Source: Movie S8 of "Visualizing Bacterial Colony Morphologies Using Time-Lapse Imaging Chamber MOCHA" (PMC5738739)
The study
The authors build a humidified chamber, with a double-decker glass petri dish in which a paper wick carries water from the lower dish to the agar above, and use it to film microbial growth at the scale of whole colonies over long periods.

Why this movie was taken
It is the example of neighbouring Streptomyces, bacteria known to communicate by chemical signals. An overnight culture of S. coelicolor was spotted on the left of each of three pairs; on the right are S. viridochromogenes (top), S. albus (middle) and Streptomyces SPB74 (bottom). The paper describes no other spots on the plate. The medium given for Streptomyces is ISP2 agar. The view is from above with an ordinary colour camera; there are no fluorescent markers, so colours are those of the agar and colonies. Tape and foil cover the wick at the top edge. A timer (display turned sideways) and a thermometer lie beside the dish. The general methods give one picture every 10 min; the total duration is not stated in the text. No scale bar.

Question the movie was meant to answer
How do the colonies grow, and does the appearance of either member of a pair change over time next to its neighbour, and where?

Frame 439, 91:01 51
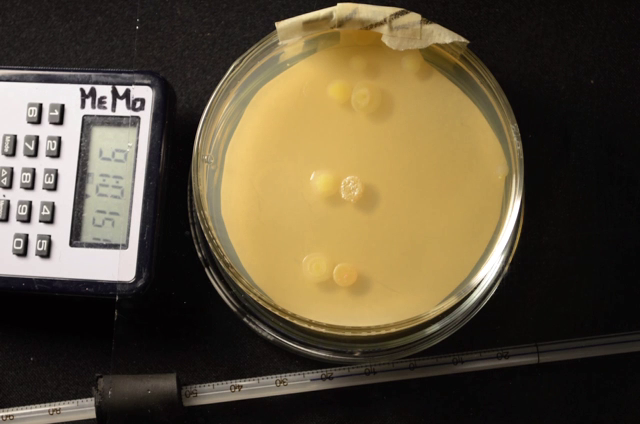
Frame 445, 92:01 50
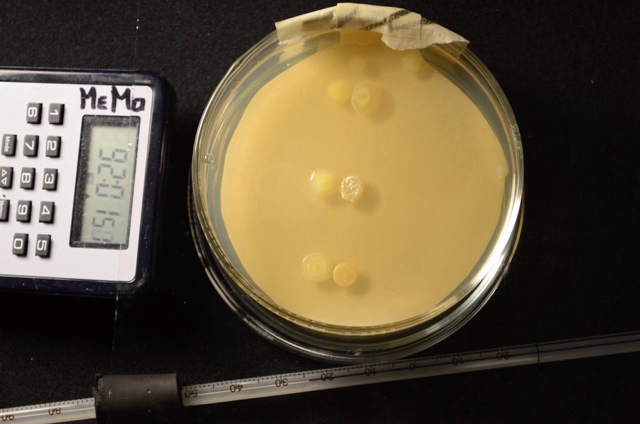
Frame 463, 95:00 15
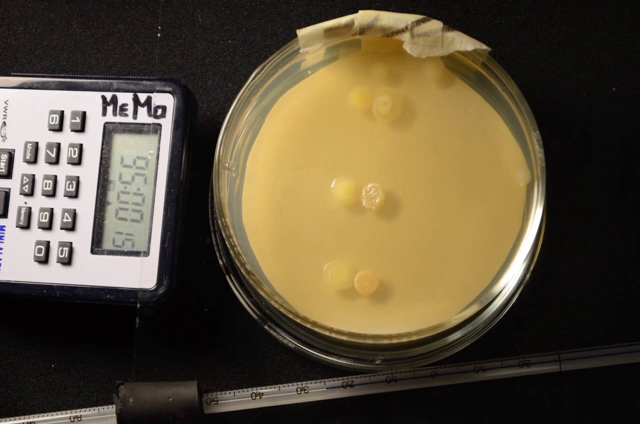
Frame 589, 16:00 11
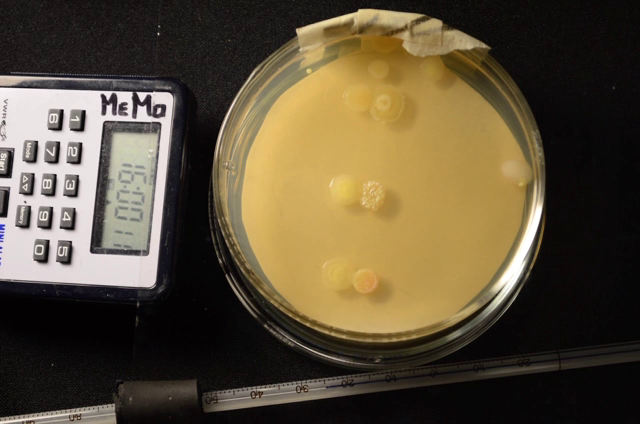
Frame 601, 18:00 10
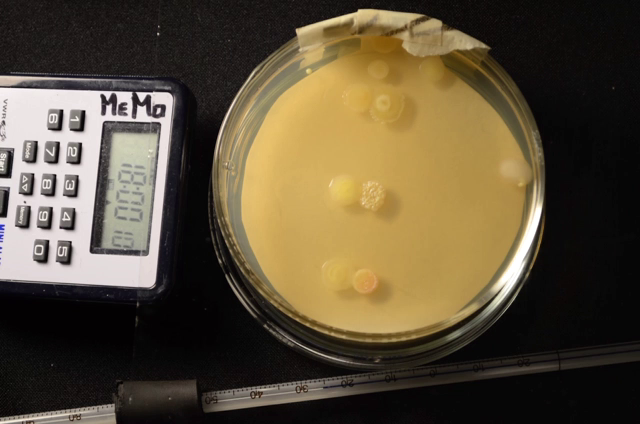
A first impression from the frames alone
Loss of yellow crosses each S. coelicolor as a wave from the partner side. Seen: yellow is replaced by amber or dull tone first next to the partner and last at the far side, at about 89-99 h (S. viridochromogenes), 114-126 h (SPB74) and, more weakly, 139-145 h (S. albus). Inference: a front taking 6-12 h to cross a colony suggests a diffusing cue, local nutrient exhaustion or a pH change rather than whole-colony ageing. The yellow could be an early metabolite such as coelimycin, unproven here. All partners lie on the same side, away from the lamp, so lighting or a plate-wide gradient is not excluded.

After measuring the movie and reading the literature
Yellow fades one-sidedly across Streptomyces coelicolor colonies
In 3 of 3 Streptomyces coelicolor colonies grown beside a relative on one plate, the yellow colour goes first on the side near the relative and several hours later on the far side, but whether the relative causes this is untested because every relative sits on the same side.

What cannot be tested comes first. The plate has no solitary S. coelicolor, every partner is on the same side, and no other movie opened contains this species. The cause is therefore inference.

What is seen is solid. In 3 of 3 S. coelicolor colonies, yellow is lost first towards the partner and later on the far side. Beside SPB74 the change moves steadily from 109 h to 128 h across 16 px, with no delay at right angles. Beside S. viridochromogenes it crosses at about 94-100 h. A camera shift at 95 h falls within that passage, yet the near half fades before it and the far half after it, while agar barely changes. Beside S. albus it is weaker: the near half changes together at about 141 h and the far margin up to 148 h. Drops exceed the agar null several-fold. The first reader's observation, including the weak albus case, is confirmed.

Does it come from the neighbour? Onsets differ by some 47 h and follow no order down the plate, and timing does not depend on distance from the colony's own centre. Against the measured lamp direction, 1 of 3 colonies (SPB74) favours the partner, 1 (S. viridochromogenes) fits neither lamp nor partner, and 1 (S. albus) cannot tell. The oblique front at the top comes from the upper right, where an unlabelled colony and the wick lie. S. viridochromogenes' own earlier loss of yellow also runs in the same image direction. Changes in the gap between partners precede the fronts by about 25, 4 and 27 h, so a fixed contact delay is not supported. I put the neighbour at about 50%, lamp and plate gradient at 20% each, an intrinsic wave at 10%. Signal, depletion and pH are not separable; the pigment is unidentified. Faster spreading after the front is suggestive in two colonies, late in one, and not fitted in the third.

The source paper's passages mention only pink in SPB74; Fig. 2h is too coarse and Fig. S1 shows another experiment. The nearest paper, PMC8262882, shows centre-out expression waves in S. coelicolor and local distortion by a neighbour. PMC8510531, with the same partner species on ISP2, shows red pigment gained near partners at endpoints. What is left is the one-sided yellow-loss front in time: a new case of a known kind, awaiting solitary colonies, opposite-side partners and a rotated lamp.

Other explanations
1. Lamp-related effect (about 20%), including light-dependent biology. For: 3 of 3 fronts run broadly from shaded to lit side; albus fits lamp as well as partner; for SPB74 the lamp axis also fits well (R2 0.88 v 0.92); S. viridochromogenes shows the same direction. Against: static shading cannot make a step that moves with time; SPB74 intervals nearly all exclude the lamp axis and viridochromogenes misses it by about 40-60 deg.
2. Plate gradient, wick or unlabelled colonies (about 20%). For: the oblique top front; extra-colony distance R2 0.27 v partner 0.33 there; plate-centre R2 0.43 v 0.41 for albus. Against: these sources give R2 at most 0.04 for SPB74, and wick or extra colony at most 0.02 for albus; onset not ordered by distance from the wick.
3. Intrinsic wave or ageing in a lopsided colony (about 10%). For: S. coelicolor has intrinsic expression waves (PMC8262882); no solitary control here. Against: those run outward from the centre, whereas centre-distance R2 is at most 0.03 here.
4. Camera or display artefact: rejected (two fronts lie far from the cut).

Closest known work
Nearest: PMC8262882 (passages read). Time-lapse of S. coelicolor shows redZ, adpA and bldN expression waves radiating from the centre; neighbour Amycolatopsis AA4 reduces bldN and aerial hyphae on its side through iron. Same: travelling transition; neighbour-facing asymmetry. Left as new: a one-sided front of yellow loss crossing the colony.
PMC8510531 (passages read): same partner species on ISP2; S. coelicolor gains red pigment, measured as strongest in the quarter facing Amycolatopsis; Cvn8 negatively regulates coelimycin genes in interactions. Differs: endpoint pictures, red gain, no crossing time.
PMC6667686 (passages read): yellow coelimycins and their shut-off; no colony front in the passages.
PMC5207766 (passages read): S. coelicolor failed to explore, so the faster edge here should not be called exploration.
PMC13621833 (passages read): imaging of interacting S. coelicolor; no yellow front in the passages.
PMC4636228 (search opening only): S. lividans pigment limited to contact zone.
The 2013 secreted-metabolome study was searched for, not returned and not read.

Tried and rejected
Splice artefact (rejected). Centre-out or edge-in wave (rejected for 3 of 3). One wick or plate-centre source for all three (rejected by SPB74). Lamp axis (not excluded; disfavoured by SPB74 and viridochromogenes, undecided for albus). First shadow estimate at the top pair (2 to -6 deg) was disturbed by nearby features; re-measured as 21-26 deg, though the ring minimum there stayed unstable (-15 to 60 deg). Contact with constant lag (not supported). Edge-acceleration fit failed in 1 of 3. Extra upper colonies gave no usable yellow-loss map.

